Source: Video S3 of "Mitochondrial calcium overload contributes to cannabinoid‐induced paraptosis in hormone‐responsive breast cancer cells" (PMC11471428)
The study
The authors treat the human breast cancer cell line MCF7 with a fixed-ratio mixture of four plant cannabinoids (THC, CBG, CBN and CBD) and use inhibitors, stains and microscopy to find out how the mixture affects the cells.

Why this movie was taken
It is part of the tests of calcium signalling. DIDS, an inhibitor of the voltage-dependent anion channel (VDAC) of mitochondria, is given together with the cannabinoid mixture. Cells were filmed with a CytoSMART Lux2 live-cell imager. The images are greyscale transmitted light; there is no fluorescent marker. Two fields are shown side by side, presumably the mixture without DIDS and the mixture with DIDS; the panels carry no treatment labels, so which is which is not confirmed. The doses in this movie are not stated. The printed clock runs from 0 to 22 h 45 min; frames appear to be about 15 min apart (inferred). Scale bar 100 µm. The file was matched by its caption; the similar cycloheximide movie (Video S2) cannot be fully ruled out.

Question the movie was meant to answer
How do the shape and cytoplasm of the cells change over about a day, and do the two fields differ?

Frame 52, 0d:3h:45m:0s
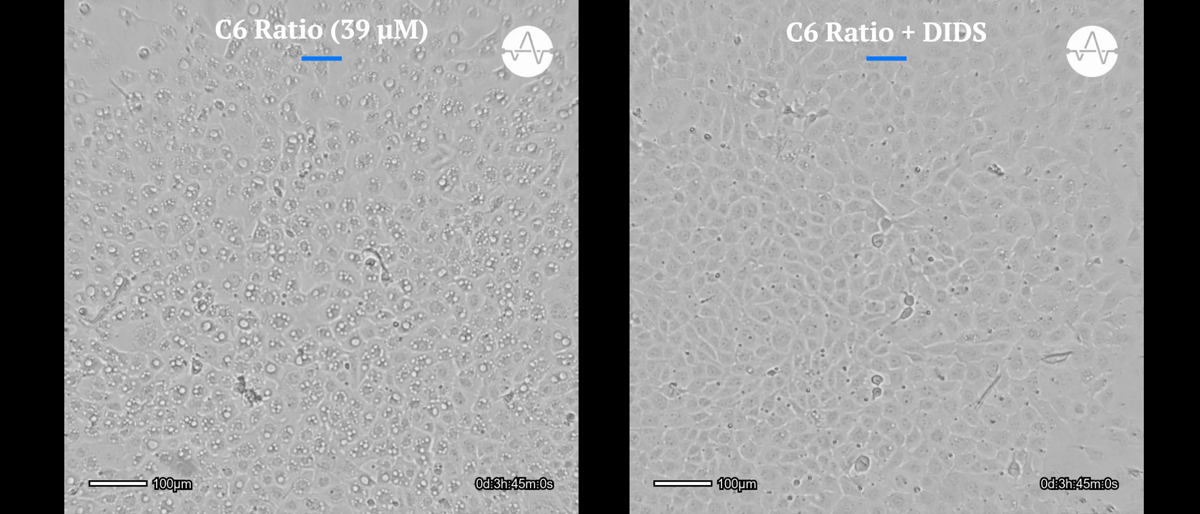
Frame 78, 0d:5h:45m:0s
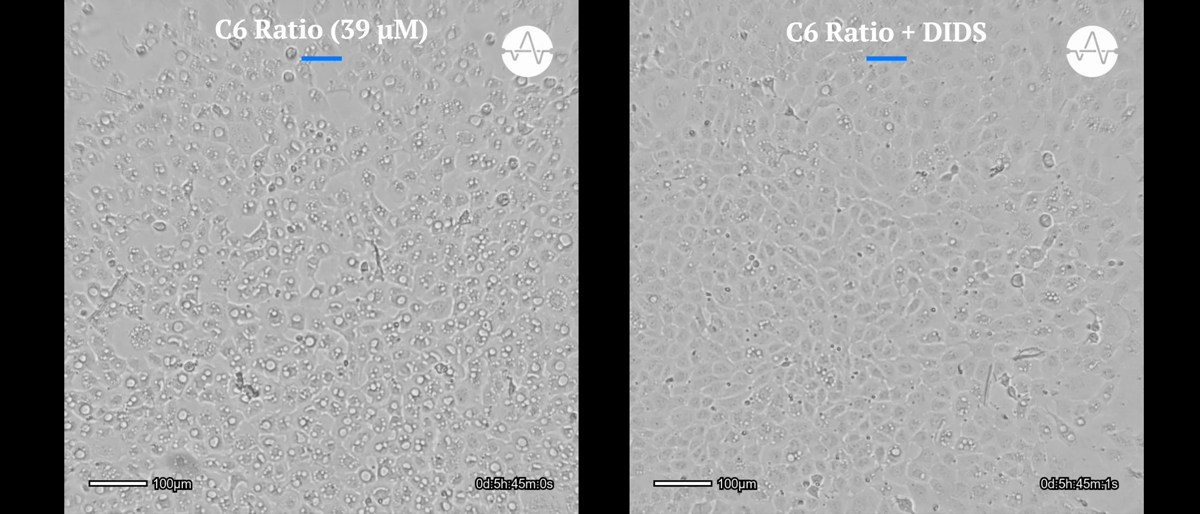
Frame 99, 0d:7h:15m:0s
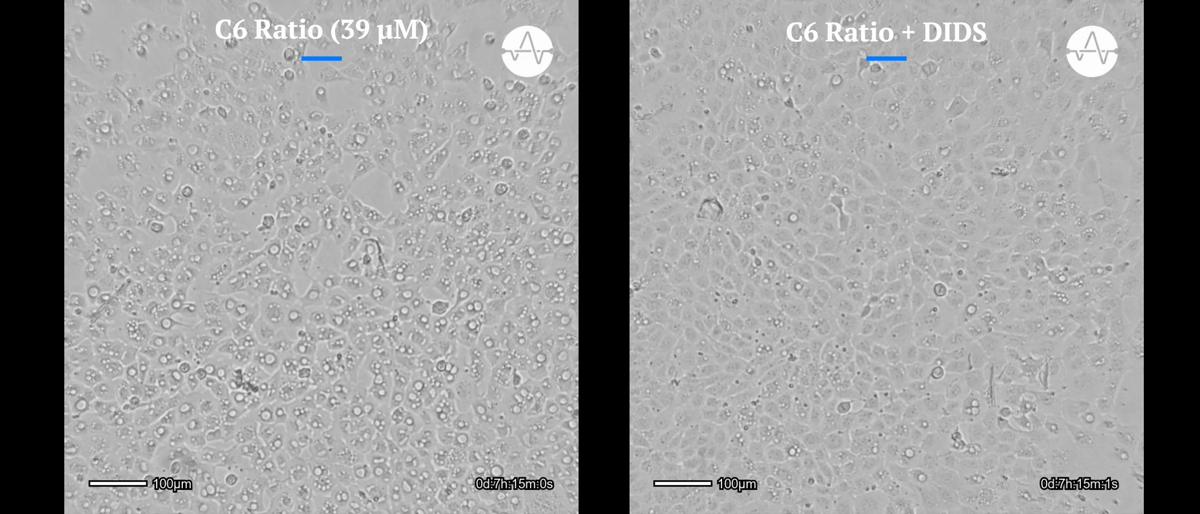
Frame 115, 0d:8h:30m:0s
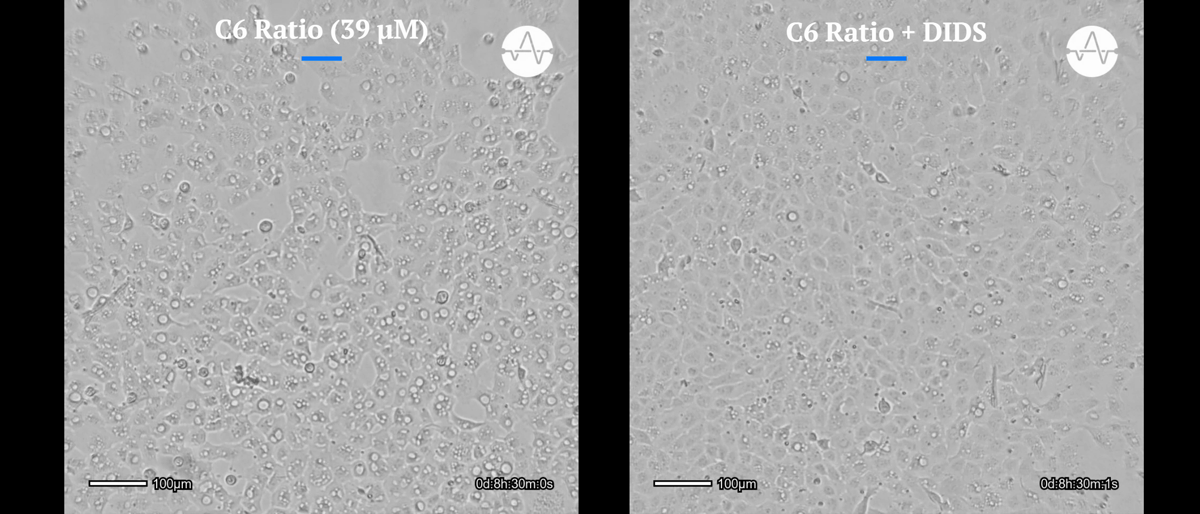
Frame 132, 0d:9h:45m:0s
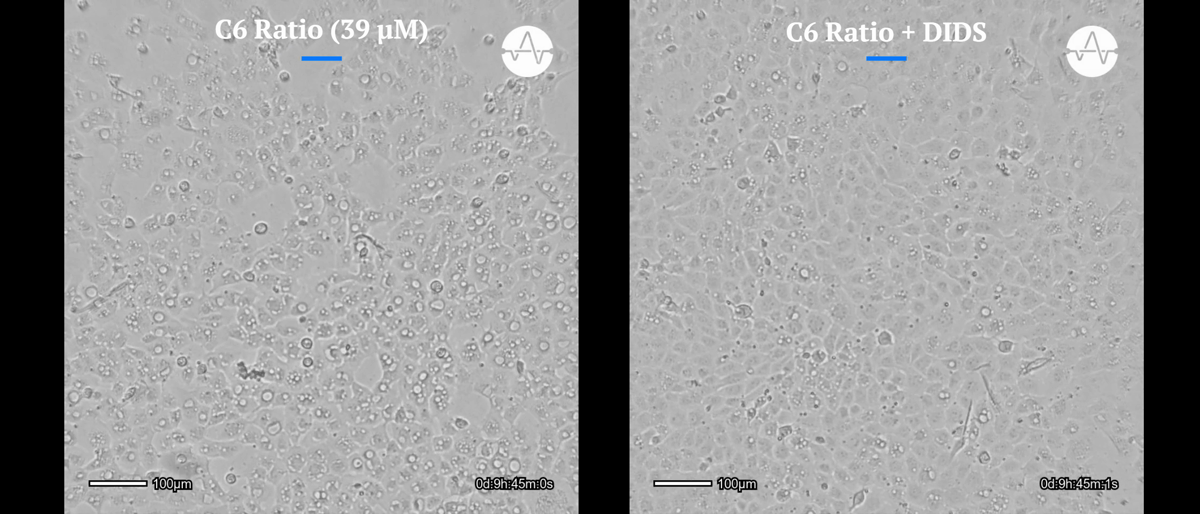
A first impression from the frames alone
The sheet seems to tear most where cells are large, flat and less crowded with vacuoles, not where vacuoles are densest. Seen: from about 3.75 to 6 h, large bright vacuoles are packed most densely in the lower half of the mixture-only field. The earliest and largest upper gaps open among broader, flatter cells with fewer conspicuous vacuoles. Lower gaps follow later. Inference: vacuole load may not set where adhesion fails. Cells that are highly spread, and so under more tension, may let go first, or retraction may be a separate branch of the injury. This adds a spatial argument to the temporal separation already noted (vacuoles stop growing before most tearing). An optical or focus gradient could exaggerate the difference in vacuole density.

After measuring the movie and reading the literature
Upper-first tears: cell size explains little
In the one well filmed here, holes in a cannabinoid-treated breast cancer cell sheet open first in the upper half, but the apparent lack of vacuoles there is largely explained by an image-contrast gradient, and starting cell size did not predict where new holes opened at any of the 5 times tested.

The first reader proposed that this cannabinoid-treated MCF7 sheet tears where cells are large and flat rather than where vacuoles are densest, perhaps because spread cells are under tension. The tests that would settle the cause (replicate fields at set densities, myosin inhibition, a tension measure) cannot be run here.

What is seen, in one well: holes open mostly in the upper half first, about 10% bare area against 2% at 8.5 h and 22% against 12% at the end. Some lower holes missed by the mask are visible by 8.5-10 h. The first upper holes open among neighbours that are themselves vacuolated. Upper-first tearing does not repeat in the other mixture well, whose lower half tears more.

The vacuole gradient is largely explained by image contrast. Raw vacuole signal rises 2.3-fold downward, but contrast already rises 1.6-1.7-fold before vacuoles form. Correction with the fitted trend flattens it; that may overcorrect, because crowding adds edges. Local counts leave about 17% more spots per cell below. Upper cells are larger, by about 20%.

Starting cell size did not predict new holes at any of 5 times once areas already smooth by 4.5 h were excluded, and neither did vacuole load. The test does find planted gaps on large cells, so a strong effect would show; a weak one might not.

Evidence the other way: before exclusion, early gaps lie over 0.69 times the vacuole load. In coarse tiles at 7.5 h they go with fewer cells and fewer vacuoles. Cells ringing gaps are slightly larger at 2 of 5 times under one null, at none under the stricter row-preserving one. I infer that part of the early signal is circular, since a hole in the making contains no vacuoles.

In Video S2 the mixture well shows no cell-size effect after exclusion (0 of 3 times). The cycloheximide panel shows gaps over cells 11-19% larger, significant at 1 of 3 times under the full-shift null, in a panel blurred on one side. That panel has few vacuoles yet gaps, hinting that the two processes can separate, but wells and timing differ, and DIDS reduces both. Video S1 is the same well.

The source passages and Figures 1, 5 and 9 report vacuolation, not where gaps open. Contractility-driven rupture and cycloheximide separating vacuoles from death are already known.

Verdict: upper-first tearing stands for one field. The spatial argument built on it does not; spreading tension as a cause is untested, and the independence from vacuole load is only a null result.

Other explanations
A. Spread, tense cells let go first: about 12%. Tension untested. For: CHX panel, new gap cores over larger cells 1.19 (p_xy 0.005), 1.11 (0.180), 1.14 (0.063) at 12, 16.5, 22.75 h; rings 1.11 (0.058), 1.13 (0.088), 1.12 (0.037); p_x 0.000 for cores; the ring and density results above. Before exclusion, S2 mixture gaps also lie over larger cells (1.11-1.24, p_xy 0.002-0.031). Against: 0 of 5 times here and 0 of 3 in S2 mixture after exclusion (1.05-1.09); CHX is one panel, softer at its left, where many gaps form.
B. Low vacuole load (not cell size) marks tearing sites: about 15%. For: tile correlations are mostly negative and usually stronger than those of cell area, so the first reader's own refuting comparison goes against cell size; S2 mixture at 10 h 0.26 (p_xy 0.043) on only 0.9% of area. Against: 0 of 5 here, 0 of 3 CHX and 1 of 3 S2 after exclusion.
C. High vacuole load drives tearing locally: about 5%; never significant. Highest is an S2 ring of 1.24 at 13.25 h.
D. Vacuolation and retraction are partly separate (compatible with the above): about 35%. For: CHX panel has few blobs (corrected 0.026 against 0.061 in its partner at 22.75 h) yet gaps form; S2 mixture peaks at 0.080 yet tears less than this field (0.028). Against: DIDS lowers both; wells, timing and contrast differ; CHX gaps partly pre-exist.
E. Uneven drug, flow or temperature: untestable from one field.

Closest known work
Nearest: PMC11525174 (passages opened). Same: holes in epithelial sheets can be driven by contractility, and blebbistatin prevents them. Differs: suspended sheets, no vacuoles, no test of starting cell size in the passages read. Left as new: only a null spatial test in one vacuolating well.
PMC5520731 (passages opened): cycloheximide delays vacuoles but enhances death in glioblastoma; already separates vacuoles from cell fate, in other cells and with another drug.
PMC7587381 (passages opened): the same mixture vacuolates MCF-7; no gap mapping in the passages returned.
PMC13469578 (passages opened): model of holes from local strain; no drug.
PMC11471428 (source; passages and Figures 1, 5, 9 opened): same well, no spatial analysis found.

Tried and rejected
Two early gap masks were nearly blind to lower gaps and were replaced. Panel-to-panel correlations other than main-left with S1-right had arbitrary offsets and were not used. The strong vacuole deficit under S2 mixture gaps (0.26-0.58) used vacuoles measured while gaps were opening; with earlier vacuoles and exclusion it is 0.72-0.82, not significant, except 0.26 at 10 h on 0.9% of area. One call failed on a library argument. A per-gap count was not made.

